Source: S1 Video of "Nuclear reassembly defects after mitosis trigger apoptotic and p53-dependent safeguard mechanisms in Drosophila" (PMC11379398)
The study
The authors use RNAi in cultured Drosophila D-Mel (d.mel-2) cells and in developing wing discs to study how nuclei reassemble after mitosis, focusing on the proteins Ankle2, BAF (a DNA-binding protein that also interacts with nuclear envelope proteins) and Lamin.

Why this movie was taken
It is the control for a comparison with Ankle2-depleted cells. A living D-Mel cell expressing GFP-BAF (green) and mCherry-Tubulin (magenta, microtubules) was treated with non-target dsRNA against a bacterial kanamycin resistance gene. It was filmed by spinning-disk confocal microscopy, in a single merged panel. The printed clock appears to be h:min:s and runs from -01:18:39 to 01:11:49 over 123 frames (about 74 s apart, calculated from the clock); for the matching figure, time zero is the beginning of spindle elongation in anaphase. Scale bar 5 µm. Whether frames are single planes or projections is not stated.

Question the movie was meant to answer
Where is GFP-BAF in a control cell before, during and after mitosis, and does its distribution or brightness change?

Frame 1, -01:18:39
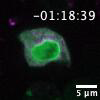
This D-Mel cell is in interphase, with its nucleus intact and BAF held mainly inside it. GFP-BAF is concentrated along the nuclear rim, fills the nucleoplasm and is weaker in the cytoplasm. The rim fits BAF's known role as a bridge: its dimers bind DNA and also LEM-domain proteins of the inner nuclear membrane and lamin. A dimmer patch inside the nucleus may be the nucleolus, where BAF would have less chromatin to bind, though no marker confirms this. mCherry-Tubulin is spread through the cytoplasm and largely excluded from the nucleus, with no spindle, so the envelope still separates the two compartments. The cell is angular rather than rounded, and with anaphase about 79 minutes away, it is probably in G2.

In other work, mitotic kinases of the VRK1/NHK-1 family phosphorylate BAF and loosen its hold on DNA and envelope partners as cells enter mitosis. At exit, dephosphorylation involving PP2A and Ankle2 lets BAF rebind chromosomes and recruit membrane and lamin, so that each daughter builds a single nucleus. Here the dsRNA has no fly target, so Ankle2 should be present. The cell therefore provides the normal sequence of BAF release and return, with tubulin reporting the mitotic stage.

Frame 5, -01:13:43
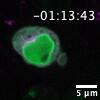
The cell remodels its surface over these five minutes while its nucleus stays sealed. It draws in its angular edges and becomes nearly oval. On one side a thin cytoplasmic extension gives way to a small round lobe that contains cytoplasmic GFP-BAF but no nuclear material. This is probably actomyosin contraction in a loosely attached, motile cell, with the lobe a bleb or a retracted protrusion. Mitotic rounding seems less likely so long before anaphase, with no spindle present.

BAF still lines a continuous rim and fills the nucleoplasm, so its mitotic release has not begun. The nucleus deforms along with the cell, and its larger outline could partly reflect a different optical section. The BAF-poor patch persists and sharpens, strengthening the nucleolus reading. mCherry-Tubulin gathers beside the flattened face of the nucleus, is brightest around -01:16, then looks weaker. This may be a microtubule-rich area passing through focus; no centrosome marker identifies it. The dark spot beside it, lacking both markers, is probably a vesicle or lipid droplet.

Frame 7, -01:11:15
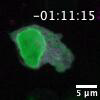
The cell pushes most of its cytoplasm to one side in about two and a half minutes, and its nucleus ends up against the opposite edge. The small lobe broadens by -01:12:29, then becomes a wide, irregular protrusion filled with tubulin and weak cytoplasmic BAF, while the cytoplasm on the far side shrinks to a thin margin with a pointed corner. Actomyosin contraction probably drives cytoplasm into a weakly resisting part of the cortex, perhaps with actin-driven spreading; neither actin nor myosin is labelled. This loss of the oval shape further weakens mitotic rounding as the explanation.

The nucleus elongates and tapers as the cell reshapes, yet BAF keeps its continuous rim and nucleoplasmic pool, so the envelope bends without visible rupture and BAF remains in its interphase state. The presumed nucleolus becomes indistinct, and the tubulin-rich patch beside the nucleus is no longer visible. A changed nuclear orientation or focal plane could explain both, so nucleolar disassembly cannot be inferred.

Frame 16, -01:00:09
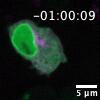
The cell stays in interphase but keeps reshaping itself: it fills in the notch beside its protrusion by -01:00:09, while small lobes and a pointed corner come and go at its edge, as expected of continuing cortical contraction and protrusion. The nucleus remains pressed to one side and alternates between half-moon and oval profiles, yet BAF keeps its continuous rim and nucleoplasmic pool, so neither envelope opening nor BAF release has begun.

mCherry-Tubulin repeatedly concentrates beside the nuclear face toward the bulk cytoplasm, as two foci at -01:08:47 and -01:03:51, faint between them. This recurrence suggests a persistent perinuclear structure drifting through focus, perhaps duplicated centrosomes gathering microtubules in G2. Dense microtubule bundles or tagged protein in lysosomes could look similar, and no spindle has formed.

The BAF-poor patch is clear again by -01:07:33, supporting orientation or focus, not nucleolar disassembly, for its earlier loss. Its shifting position suggests nuclear rotation or a changing section.

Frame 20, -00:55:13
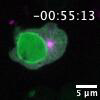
The cell shows one microtubule-organising centre beside its nucleus more clearly than before. The diffuse mCherry-Tubulin patch tightens into a compact, brighter focus by -00:56:27, and at -00:55:13 faint fibres fan out from it into the cytoplasm. This aster-like pattern favours a centrosome, or an unresolved pair, over tagged protein in lysosomes. Its peak is no brighter than that of the focus at -01:10:01, so it has probably moved back into the plane rather than newly recruited microtubules. In other Drosophila cells, γ-tubulin and Centrosomin already sit close to the centriole in G2 and spread outward when Polo acts at mitotic entry (PMC3438536); nothing here shows that step, and no spindle exists.

The nucleus is indented on the face toward this structure at -00:58:55, flattened at -00:57:41, then broad and rounded by -00:55:13. Microtubules or squeezed cytoplasm may have pressed on a pliable envelope, although the size change probably includes a shifted section. BAF still lines the rim and fills the nucleoplasm, and the presumed nucleolus remains, so the cell is still in its interphase state.

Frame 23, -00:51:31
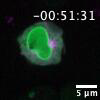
The cell squeezes and reshapes its nucleus while the microtubule-organising centre stays against the envelope. At -00:53:59 cytoplasm bulges into lobes at both ends of an elongated nucleus. These lobes then shrink, and by -00:51:31 the cell is compact with cytoplasm all around the nucleus, probably because cortical contraction redistributed it.

The nuclear face beside the mCherry-Tubulin focus is nearly straight at first, but is notched by -00:52:45 with the focus in the notch. The focus stays there as the nucleus changes shape, suggesting physical coupling. In other cells, dynein at the envelope draws centrosomes inward, and growing microtubules push on it. A second fold starts on the opposite face at -00:52:45 and is deep by -00:51:31. No focus is visible there, so either a second organising centre lies out of the plane or cytoplasmic pressure bends the envelope. The first aster's fibres are clear at -00:52:45, then it dims, so progressive maturation is not established.

BAF still traces both folds and fills the nucleoplasm, and the presumed nucleolus persists. The envelope is deformed but not visibly opened, and BAF has not been released.

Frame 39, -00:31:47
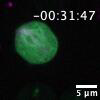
The cell enters mitosis: it rounds up, makes its nucleus permeable and then releases BAF. From -00:49:03 two mCherry-Tubulin foci sit in separate nuclear notches, strongly supporting separated centrosomes that indent a flexible envelope.

Tubulin is still largely excluded from the nucleus at -00:40:25, but by -00:39:11 it is as concentrated inside as in the cytoplasm, and by -00:37:57 more so. The envelope has therefore become leaky within about 74 s, through dismantled pores or the polar openings described in S2 cells (PMC6003134). BAF leaves more slowly: at -00:37:57 its nucleoplasmic level has not fallen, although its bright rim is fading into it. Most nuclear BAF is probably still bound, perhaps to chromatin, until phosphorylation frees it.

From -00:36:43 pockets lacking both markers, perhaps condensing chromosomes or the nucleolus, interrupt the nuclear area. By -00:35:29 the rim is mostly gone and microtubules reach in from the focus, while the side away from it still holds more BAF. By -00:31:47 BAF is nearly even, the cytoplasm has gained about a fifth, favouring redistribution over destruction, and no chromosome enrichment is visible. Tubulin fibres run inward from one edge, probably an early spindle partly in focus.

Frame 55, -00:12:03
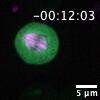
The cell builds its bipolar spindle and brings its chromosomes toward alignment while BAF stays off them. mCherry-Tubulin is in sparse fibres until -00:28:05, brightens at one pole by -00:25:37, and forms a spindle with two tapering halves by -00:21:55. Centrosomal and kinetochore microtubules are probably being bundled and stabilised, although the spindle may also have moved into focus. By -00:12:03 it is broader, shorter and more central, through poleward-force balancing or tilt.

The pockets lacking both markers are faint at first, become clear again beside the fibres from -00:25:37, and merge into a dark band crossing the spindle's middle by -00:12:03. These are probably chromosomes gathering at a metaphase plate, though DNA is unlabelled. BAF there is roughly a quarter below the cytoplasm, which stays even and steady, consistent with sustained phosphorylation keeping most BAF off chromatin. In S2 cells a small BAF fraction remains at centromeres through mitosis (PMC7438335), too little to expect to see here.

A faint curved line beside the spindle at -00:28:05 and -00:21:55 may be remnant envelope; S2 spindles are encased by nuclear membrane remnants and endoplasmic reticulum (PMC6003134). No anaphase elongation is visible; the cell is probably awaiting checkpoint release.

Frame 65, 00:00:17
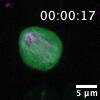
The cell passes from metaphase into anaphase, pulling its chromosomes apart while BAF still stays off them. Through -00:02:11 the spindle stays short, about 5-6 µm, with unlabelled pockets between its fibres, as expected while tension and the checkpoint hold the chromosomes near the middle. At -00:00:57 it is slightly longer and its bright fibres are fading, but the pockets are still central. By 00:00:17 it spans roughly 8 µm and the cell has begun to lengthen along its axis. Dark pockets now lie around one pole and, less distinctly, near the other. This separation strengthens their identification as chromosomes.

The main separation takes about 74 s, fitting abrupt separase cleavage of cohesin after APC/C activation. The bright kinetochore-fibre-like bundles give way to fine midzone fibres, probably as kinetochore fibres shorten and antiparallel microtubules slide.

Cytoplasmic GFP-BAF fills the space between the sets, but no rim or bright patch marks either one. Chromosome separation has thus outpaced detectable BAF rebinding, which probably awaits further dephosphorylation by PP2A with Ankle2.

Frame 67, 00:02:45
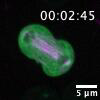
The cell drives its chromosomes farther apart and starts cytokinesis. Its spindle grows from roughly 8 to 12 µm between poles, and the cell lengthens with it from about 11 to 16 µm. At 00:01:31 it is oval, with a small bulge at one end, probably a bleb as cortical tension redistributes. By 00:02:45 a furrow pinches it from both sides.

mCherry-Tubulin concentrates in a dense central bundle between two dark chromosome pockets, with finer fibres running toward the furrow cortex. In other Drosophila cells, Feo/PRC1 and Klp3A bundle such overlaps, while centralspindlin and the RhoGEF Pebble activate Rho1 to assemble the actomyosin ring.

BAF remains cytoplasmic, and neither pocket has filled or gained a closed rim. A bright spot at the pole-facing edge of one pocket, and a fainter arc at the other, carry both signals. They could be the first BAF recruitment, or polar microtubules and membranes overlapping cytoplasmic BAF, so furrowing begins before BAF clearly returns to chromatin.

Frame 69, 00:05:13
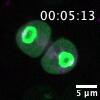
Both daughters rebuild their nuclear surface as BAF abruptly returns to chromatin. At 00:03:59 a thin BAF rim, about a quarter brighter than the cytoplasm, encloses each dark chromosome pocket on both its pole-facing and midzone-facing sides. By 00:05:13 each has become a thick, intense shell around a dimmer core, while cytoplasmic BAF has dropped by nearly a third. This supports recruitment from the existing pool; cytoplasmic tubulin away from the midzone does not drop with it, so a focal shift is an unlikely cause. Dephosphorylation by PP2A with Ankle2 probably restores DNA binding. In other cells, BAF crosslinks the surface of the packed chromosomes so that membranes wrap a single mass; the single shell per daughter fits this, but neither membrane nor lamin is labelled, so a sealed envelope is not shown.

The furrow narrows quickly, squeezing midzone microtubules into a compact bundle at 00:03:59. By 00:05:13 only weak tubulin remains beside the cleft, through disassembly or loss of focus; abscission is not established. Tubulin persists at the shells' pole-facing edges, probably at centrosomes, so the earlier bright spot there was probably polar microtubules at least in part.

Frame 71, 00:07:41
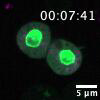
Both daughters turn the BAF shell around their chromosomes into a filled nucleus, and the capture of BAF peaks and begins to reverse. By 00:06:27 GFP-BAF fills most of each former dim core, leaving an off-centre BAF-poor patch, while cytoplasmic BAF falls to about 45% of its level at 00:03:59. By 00:07:41 the cytoplasm has regained part of that loss and one nucleus has dimmed slightly inside, so a thin, continuous rim starts to stand out, much as in interphase but far brighter. Cytoplasmic tubulin hardly changes, so BAF itself is moving rather than the focus. Chromatin is probably loosening so that BAF can reach inside, while reforming pores import or retain more; release may then overtake capture. The nuclear signal saturates the display, so the true peak is higher than it looks. The BAF-poor patch could be a re-forming nucleolus or still-compact chromatin.

The nuclei barely enlarge. The daughters round up, and their nuclei sit more centrally as pole-to-pole pulling presumably ends. The midzone bundle is no longer distinguishable and the tubulin patch beside one nucleus fades by 00:07:41, consistent with spindle disassembly or focus loss, though abscission remains unresolved.

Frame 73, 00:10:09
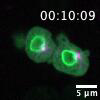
Both daughters shift BAF from a very bright nuclear fill toward a rim-dominated, interphase-like pattern. Between 00:07:41 and 00:08:55 the interior dims by more than a third while cytoplasmic GFP-BAF rises by about a quarter to a third; by 00:10:09 the interior has fallen to about the mother's interphase level and the closed rim stands out over it. The opposite changes, with cytoplasmic tubulin steady, show BAF passing from nucleus to cytoplasm, so much of the earlier capture was transient. Renewed NHK-1 phosphorylation and exit through pores could cause this, while LEM-domain proteins and lamin probably hold the rim pool; neither kinase nor pores are reported here. The nuclei have hardly enlarged.

mCherry-Tubulin gathers beside each nucleus, on the outer face in one daughter and the sister-facing side in the other, probably at centrosomes rebuilding interphase arrays. BAF is bright at both foci and the rim is distorted there, perhaps by a fold or nearby membranes.

The daughters also lose roundness and extend lobes as they begin respreading, while remaining in contact; abscission is still unresolved.

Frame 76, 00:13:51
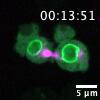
The daughters have their nuclear rims in place but are still joined by a microtubule bridge. At 00:13:51 a very bright mCherry-Tubulin bundle runs from beside one nucleus across the cleft into the sister. It is probably the compacted midzone, or midbody, which in other cells is encircled by a stable ring that matures from the contractile ring after it closes (PMC7575755). Its appearance within 74 s suggests it came into focus rather than being newly built, so the midzone was probably not dismantled by 00:07:41. The sister-facing focus noted at 00:10:09 lies where the bundle starts, so it may have been the bundle's end or a centrosome beside it; the BAF-rich rim there matches the sister's outer focus and favours a centrosome.

BAF keeps a continuous rim and a nucleoplasmic pool. One nucleus grows from roughly 3.7 to over 4 µm while its sister barely changes, so import-driven expansion is possible, but a section shift could contribute. The larger nucleus stays notched beside its outer tubulin focus, with thickened BAF there, probably a fold pressed by a centrosome.

Both daughters enlarge nucleus-free lobes, probably blebs from uneven cortical tension.

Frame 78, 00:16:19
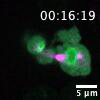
The daughters stay joined by their microtubule bridge while they tilt and shift against each other. The brightest mCherry-Tubulin lies on one daughter's side at 00:13:51, spans the cleft at 00:15:05, and is on the sister's side at 00:16:19, tapering to a thin tail. This probably samples successive parts of one sloping midzone bundle, pinched at the cleft, rather than tubulin moving across. Abscission is still not shown.

The first daughter's BAF ring shrinks, then becomes a bright patch in a small round profile as its lobe disappears. A nucleus leaving focus explains this better than envelope collapse.

The sister's nucleus narrows from about 4 to 2.6 µm, between the bundle and its brightening outer focus, probably the centrosome. Microtubules may flatten it, but its softer rim also suggests an off-centre section, so the growth suggested at 00:13:51 may have been sectioning too. Its rounded lobe becomes broad and pointed, more like protrusive respreading than simple blebbing.

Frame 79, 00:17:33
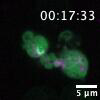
The daughters are still rolling or shifting through the focal plane while microtubules connect them, so most of this change is in position, not in nuclear state. The sister's BAF rim vanishes in 74 s, leaving only cytoplasm-like GFP-BAF in an otherwise intact, rounder cell. Envelope rupture should have spilled the bright nuclear pool and raised the cytoplasmic signal, which is not obvious here. The section has probably passed beyond the nucleus, which favours sectioning over microtubule flattening for its narrow profile at 00:16:19.

The first daughter broadens again and its BAF patch becomes a bright crescent facing the bridge, probably the edge of its nucleus coming back into view.

mCherry-Tubulin in the bridge dims but still tapers into a thin thread, now flanked by small round lobes. These are probably blebs from uneven cortical tension beside the cleft; abscission remains unresolved. The sister's pointed lobe fades to a faint ring, so it may have been a transient bleb, and the respreading suggested at 00:16:19 is now doubtful.

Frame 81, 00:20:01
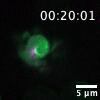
The daughters keep moving relative to the focal plane, and the sister leaves it altogether while the first daughter's nucleus comes back into view. The sister and the microtubule bridge are both gone by 00:18:47. Such complete loss within 74 s, with no debris, points to lifting or rolling of these loosely attached round cells rather than lysis. It supports sectioning as the reason the sister's BAF rim disappeared earlier, but cannot show whether abscission has occurred.

In the remaining daughter, BAF lines a curved rim and fills the nucleoplasm at 00:18:47, so its nucleus stayed assembled while out of view. The rim is thickest beside an mCherry-Tubulin focus, and by 00:20:01 that crescent has shortened to a patch still facing it. A centrosome probably presses or folds the envelope there, although a bridge remnant or local BAF-binding partners could contribute. The crescent and focus have shifted around the nucleus since 00:17:33, fitting rotation. Cytoplasm reappears beyond the focus by 00:20:01, probably another lobe entering focus.

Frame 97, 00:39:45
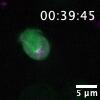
The daughter that stayed in view settles into interphase with one intact nucleus. By 00:26:11 BAF traces a closed rim around a weaker nucleoplasm, and a BAF-poor patch, probably the re-formed nucleolus, sits inside, as in the mother. The nucleus is now about 4.5-5 µm across, against roughly 4 µm at 00:13:51, which fits expansion by pore import and chromatin loosening, although earlier sections may have been off-centre.

Rim and patch persist through 00:31:07. At 00:32:21 only a smaller ring is in view, and from 00:33:35 the rim softens while BAF fills most of the profile evenly. The section probably grazes the nuclear surface as the cell turns, because the nuclear signal stays well above the cytoplasm, so neither rim loss nor BAF release is implied.

The mCherry-Tubulin focus and adjoining BAF patch move together around the nucleus. This lasting attachment favours a centrosome at an envelope fold over a bridge remnant.

The cell withdraws its irregular lobes by 00:31:07, but at 00:32:21 one nearly as wide as the nuclear part bulges out within 74 s and is merged by 00:33:35. Smaller blebs follow before the cell becomes a mostly smooth oval, probably as cortical tension evens out. The sister remains out of view, leaving abscission unresolved.

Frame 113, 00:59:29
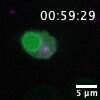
The daughter keeps its nucleus intact and rich in BAF while its cytoplasm reshapes dramatically. It is compact through 00:48:23, but by 00:49:37 a narrow neck joins it to a distal lobe; this outline broadens, shortens, and by 00:59:29 is a rounded bulge. Actomyosin-driven extension and retraction could explain this, as in the mother, although the speed suggests that tilting into the focal plane contributes. A small BAF-rich patch in the distal lobe at 00:53:19 raises the possibility that this is the sister's nucleus grazing focus, so abscission stays unresolved.

The nucleus stands out more strongly from 00:50:51, mainly because the cytoplasm beside it is dimmer and a BAF-poor area leaves the section. The nucleoplasmic BAF level itself changes by only about a tenth across the interval, so retention is steady rather than surging. At about 4.6-5 µm, the nucleus shows no clear further growth.

The mCherry-Tubulin focus lies close against the nucleus at 00:47:09 but is centred 1-2 µm from its edge from 00:49:37 to 00:50:51. It is indistinct from 00:52:05 and lies over 1 µm away at 00:59:29, without a BAF patch. If it is the same centrosome, its earlier close attachment was not permanent.

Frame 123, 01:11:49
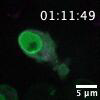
The daughter ends the movie in interphase, with BAF back in essentially the mother's pattern. From 01:06:53 GFP-BAF traces a sharper, closed rim around a bright nucleoplasm, and the BAF-poor patch, probably the nucleolus, returns and is clear by 01:08:07. It was absent through 01:05:39, most likely because the section missed it. Nucleoplasmic BAF is about 1.6 times the cytoplasm, close to the mother's ratio. The nuclear section expands from about 18-22 to 25 µm², with a long axis near 6 µm, which fits continued import-driven growth, although a more central section could contribute.

The cytoplasm stays restless. A blunt protrusion forms by 01:01:57 and is mostly withdrawn by 01:05:39; a broad extension follows within 74 s, then thins to a neck with a distal lobe, rounded by 01:11:49. The lobe carries only cytoplasm-like BAF, so a cell protrusion now seems likelier than the sister suggested at 00:53:19. Another BAF-expressing cell enters the field's edge, but its identity is unknown, so abscission remains unresolved.

The mCherry-Tubulin focus becomes diffuse after 01:01:57, consistent with a weakly organised interphase array or focus loss. BAF therefore leaves chromatin for mitosis, returns abruptly in late anaphase, and is retained by an apparently single nucleus.

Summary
BAF links DNA to inner nuclear membrane proteins and lamin, and its cycle of release and rebinding times nuclear disassembly and reassembly. From -01:18:39 to -00:40:25 the interphase-like cell keeps BAF at a closed rim and in the nucleoplasm while cortical activity and centrosomes deform the nucleus. Tubulin floods the nucleus by -00:39:11 while BAF is still held there; the rim fades from -00:37:57, is mostly gone by -00:35:29, and BAF is nearly even by -00:31:47, probably through NHK-1 phosphorylation. The spindle forms by -00:21:55 and elongates at 00:00:17, with BAF depleted from the presumed chromosomes. Furrowing is clear at 00:02:45. A faint BAF rim surrounds each chromosome mass at 00:03:59, and an intense shell at 00:05:13, consistent with dephosphorylation by PP2A with Ankle2. BAF fills the interior by 00:06:27, starts returning to the cytoplasm by 00:07:41, and is rim-dominated by 00:10:09. One daughter leaves focus by 00:18:47; the other ends with a larger, apparently single, interphase-like nucleus at 01:11:49.

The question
The movie answers the location question clearly for this one cell. GFP-BAF is at the nuclear rim and in the nucleoplasm before mitosis (-01:18:39, -00:51:31), dispersed and off chromosomes from -00:31:47 to 00:02:45, and back around both chromosome masses at 00:03:59 to 00:05:13. It ends in nearly its starting pattern (01:11:49), with a similar nucleus-to-cytoplasm ratio. Local brightness changes strongly: the reforming nuclei at 00:05:13 to 00:07:41 greatly exceed the interphase nucleus and saturate the display, while the cytoplasm falls to under half by 00:06:27, then largely recovers by 00:08:55. Whether total BAF changes is answered only partly, because of this saturation, focus shifts and the loss of one daughter from view. The dependence on Ankle2 needs the depleted cell: in the companion movie its daughters form no comparable bright shell by about 9 minutes, but that is also one dividing cell.

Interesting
1. Nuclear BAF overshoots, then falls as cytoplasmic BAF rises (00:06:27 to 00:10:09). Early chromatin may capture BAF in excess before kinase activity or export resets it. Fairly sure of the movement, since both daughters agree and cytoplasmic tubulin stays steady; unsure of the cause. Whole-volume quantification without saturation, FRAP and NHK-1 inhibition would test it.

2. The nucleus becomes permeable to tubulin by -00:39:11, yet nucleoplasmic BAF has not fallen at -00:37:57, and a nuclear patch away from the microtubule focus still holds about 1.4 times the cytoplasmic level at -00:34:15. BAF release may therefore be limited by unbinding from chromatin, not by envelope opening. Fairly sure of the order, less of the polarity. Fast 3D imaging with a nuclear import reporter, DNA and lamin markers, and unphosphorylatable BAF would test it.

3. Tubulin foci sit in nuclear notches before mitosis (-00:52:45 to -00:40:25), and a BAF patch tracks one afterwards (00:18:47 to 00:40:59) until the focus moves away by 00:49:37. Centrosomes may pull or push the envelope into BAF-rich folds. Fairly sure of the association, unsure of the mechanism. A centriole marker, dynein or LINC depletion, and microtubule depolymerisation would test it.

